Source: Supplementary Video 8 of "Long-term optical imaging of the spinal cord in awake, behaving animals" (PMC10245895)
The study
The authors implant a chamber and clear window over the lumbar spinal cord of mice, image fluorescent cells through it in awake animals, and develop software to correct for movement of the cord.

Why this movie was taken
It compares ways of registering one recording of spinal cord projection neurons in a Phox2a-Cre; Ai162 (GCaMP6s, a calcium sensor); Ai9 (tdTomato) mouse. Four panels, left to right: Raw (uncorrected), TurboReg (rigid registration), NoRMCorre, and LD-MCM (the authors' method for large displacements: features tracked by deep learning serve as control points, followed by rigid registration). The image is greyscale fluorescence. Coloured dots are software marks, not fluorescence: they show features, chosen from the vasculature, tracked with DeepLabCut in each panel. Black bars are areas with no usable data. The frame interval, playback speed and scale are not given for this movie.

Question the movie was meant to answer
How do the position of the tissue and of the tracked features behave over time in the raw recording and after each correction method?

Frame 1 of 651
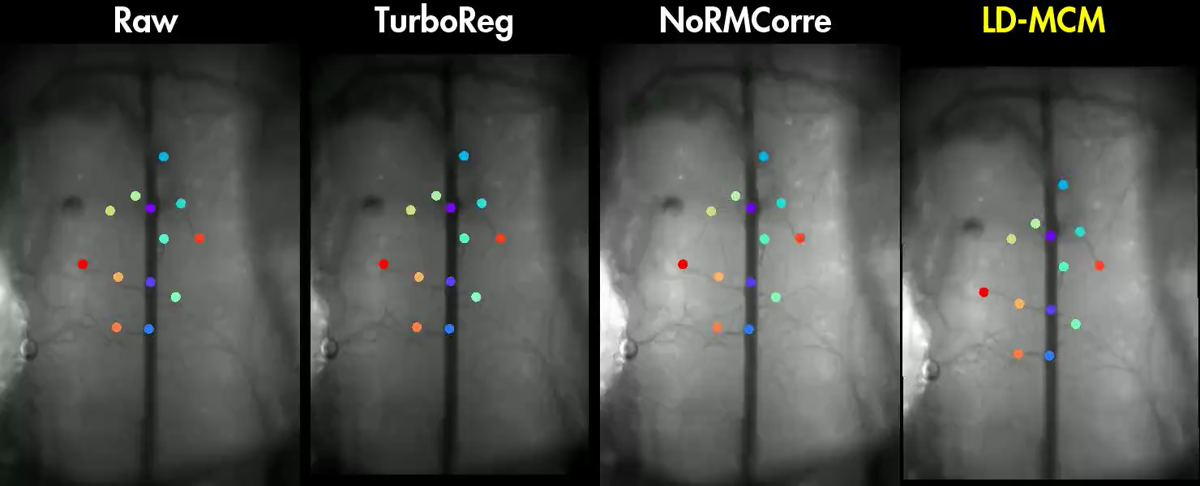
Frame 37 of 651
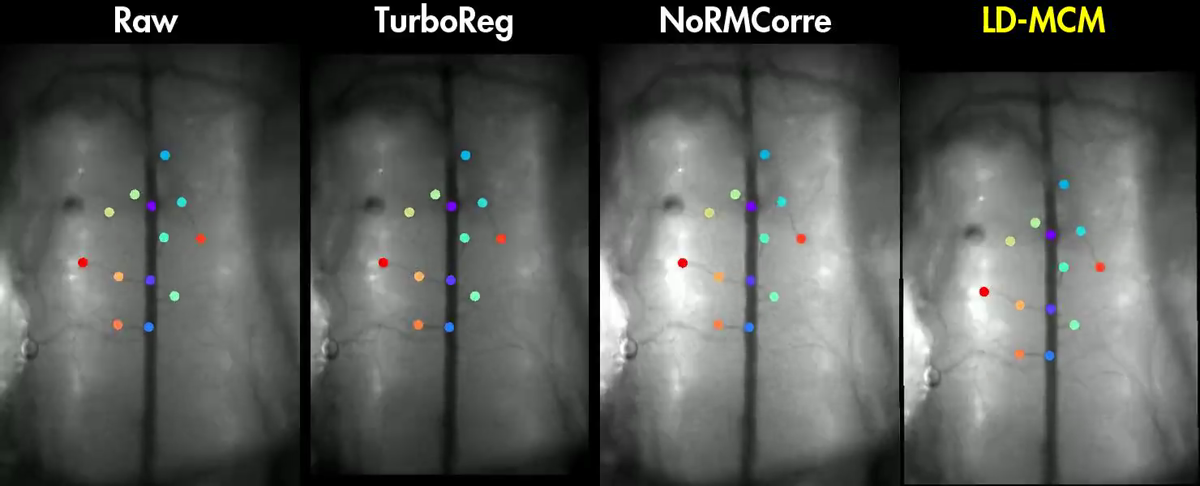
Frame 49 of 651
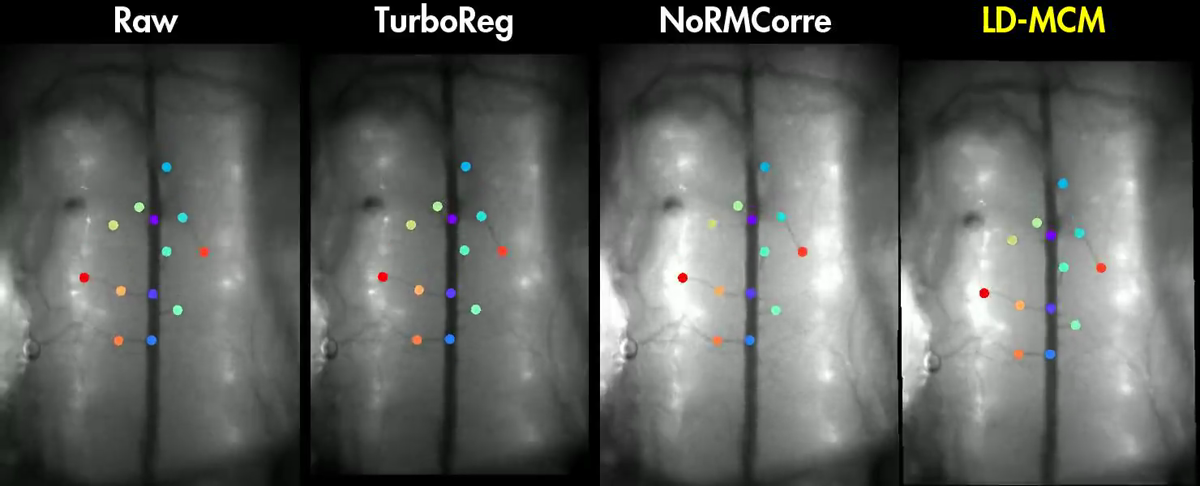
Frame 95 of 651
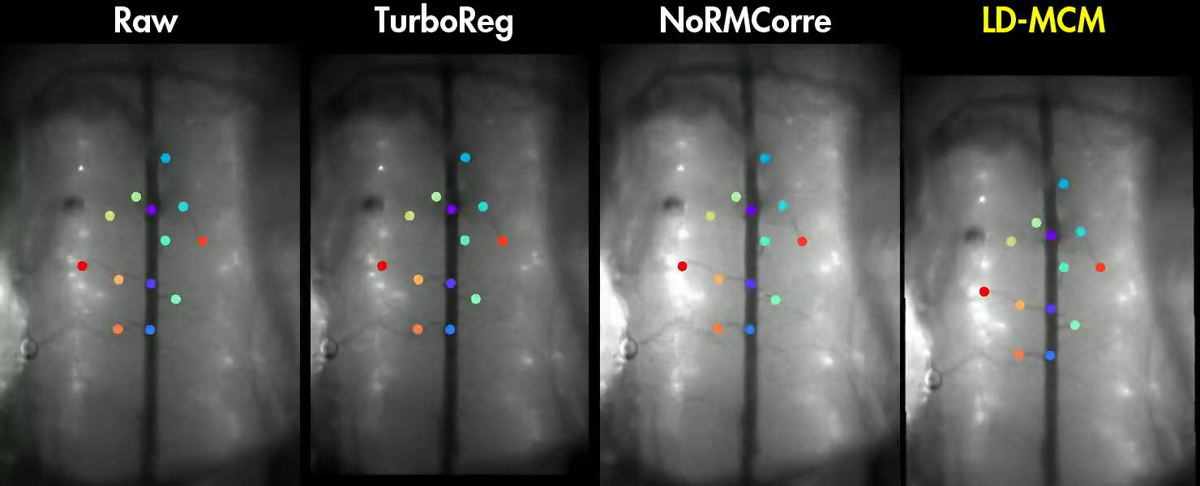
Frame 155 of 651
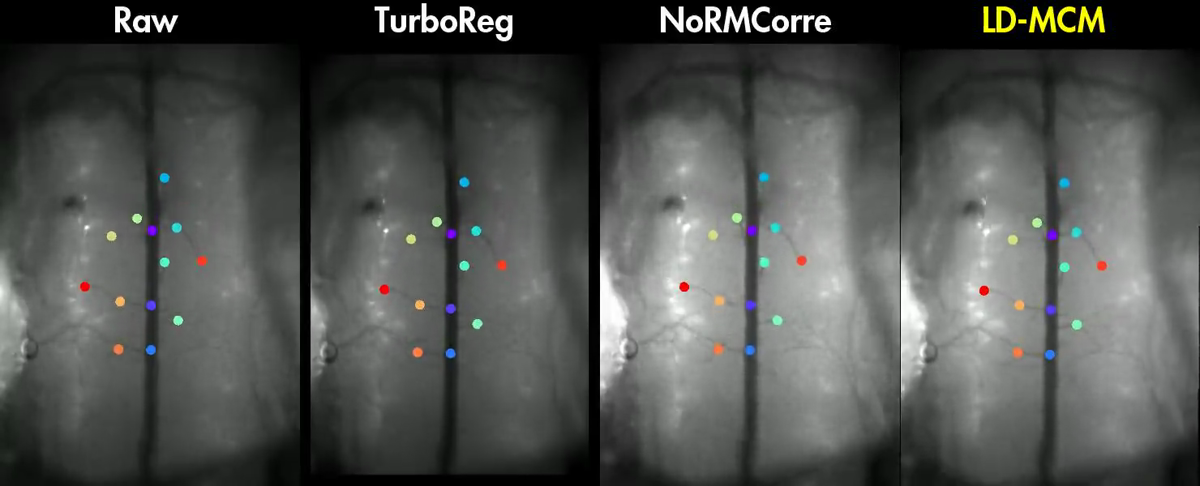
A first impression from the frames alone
A second vascular layer may stay almost fixed to the window while the cord slides beneath it. Seen: in LD-MCM, where the cord landmarks are nearly still, the rostral transverse vessel and dark arch move together with the round patch and the image border. They lie close to the landmarks in displaced postures (323, 409) and far from them at 277 and 611. Their distance from the border changes little by comparison, so they are nearly static in Raw. Inference: they probably lie in dura, regrown tissue or another layer attached to the chamber, while the tracked vessels belong to the cord surface. The notes recognised only the patch and the edge object as static. A static layer that itself has vessels would be a strong competing alignment target, helping explain why whole-image registration leaves most of the slide, and it would also shade cells. A steep strain gradient toward the rostral end of the cord is the main alternative.

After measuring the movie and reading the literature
Fixed blood vessels overlie a sliding spinal cord
In one recording, blood vessels and dark marks seen through a mouse's spinal window stay still while the cord slides past them, which can fool ordinary image alignment; the authors already draw and describe this problem in their paper.

Two limits come first. Depth cannot be measured from this recording, and none of the five other movies opened shows raw cord motion, so the result rests on one movie of one mouse.

When the mouse moves, its spinal cord slides head-to-tail under a window held by an implant on the vertebrae. The first reader proposed that some rostral vessels belong to a separate layer that stays with the window. The pixels agree. All 13 tracked cord landmarks move together over about 90 pixels (slopes 0.98-1.02). The transverse vessel, arch, round patch, lower-left vessel and right lateral vessel do not: on frames not used to build the template each stays within three pixels of zero in 55 of 55, and none of the 38 frames with a large cord shift finds them at the cord's position. A faint right mid-field vessel is less clean, 49 of 55. The static set is thus larger than the reader listed.

The alternative was one tissue whose motion fades toward the rostral end. With the static image removed and a held-out template, eight bands along the cord have slopes of 0.92-1.14, with 31/51 frames on the cord in the most rostral band, 43-55 of 55 in the middle six, and 21/31 in the most caudal. A shuffled template reaches only 1-15 frames per band, although its slopes scatter. There is no fading, but the ends are weaker evidence.

The alignment claim also received a direct test. My own translation search locks to zero in 35 of 38 large-shift frames; when static structure is masked, 28 of 38 follow the cord. Masking the vein alone did not help, and subtracting the static mean gave a mixed result, 75% of large shifts but an overall slope of 0.27. TurboReg in the movie leaves 97% of the slide and NoRMCorre 82%. I did not rerun TurboReg, so its cause of failure is inferred.

What the static structures are is also inferred. New vessels or light fibrosis is the authors' label for such features; residual dura or a laminectomy rim remains possible, especially for the arch. Shading of cells was not tested.

None of this is new. Fig. 2a draws 'Overlying features with no motion', including 'Vasculature from angiogenesis (dorsal to the spinal cord)'; the text says these move differently from the cord and can be taken as fiducials; Fig. 2c,d prints this recording. The finding is real and correctly read, and it is a stated reason for building LD-MCM. Only the numbers are added.

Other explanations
1) Strain gradient in a single tissue: against, cord bands show no falling slope on held-out frames and all dots share one motion; about 3%, kept open mainly because the end bands are weak (31/51 and 21/31).
2) Static features are only dirt, bubbles or implant rim, not vessels: likely for the ring, plausible for patch and arch; against it for the set are the branching lines in the window-frame mean; about 10%.
3) Compositing or compression artefact: against, Fig. 2c,d prints the same structures and both motions occur in the same Raw frames; below 1%.
4) Residual dura rather than regrown vessels: open, about 30%; Methods say dura is pulled laterally, so margins may keep it.

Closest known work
Nearest: PMC10245895 (source, opened): same phenomenon, cause and consequence. What is left as new is only the numbers: slopes of individual static features and the masked-alignment test.
PMC4853475 (opened): awake mouse cord moves mainly rostrocaudally (8.5 um at rest, 22.3 um during walking or running), largely uniform, corrected with TurboReg; the passages read report no static vascular layer.
PMC3597636 (opened): window chamber with artificial dura to prevent scar, motion noted; the passages read report no sliding layer.
PMC10030868 and PMC9005710: search hits only, not opened.

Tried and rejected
Nearest-neighbour dot linking mislinked dots and gave a wrong shift at frame 651; replaced by constellation matching. The first tracking run did not print its last boxes (cord and vein). The rostral vein box gave slope 0.004 but is discarded because the vein is straight and the box overlaps arch rows. The first band test was partly circular, so it was repeated with held-out frames and a shuffled control, whose slopes proved unreliable. Vein-only masking and static subtraction gave the unfavourable or mixed results reported. Depth stack, dye and rerunning TurboReg were not possible here.

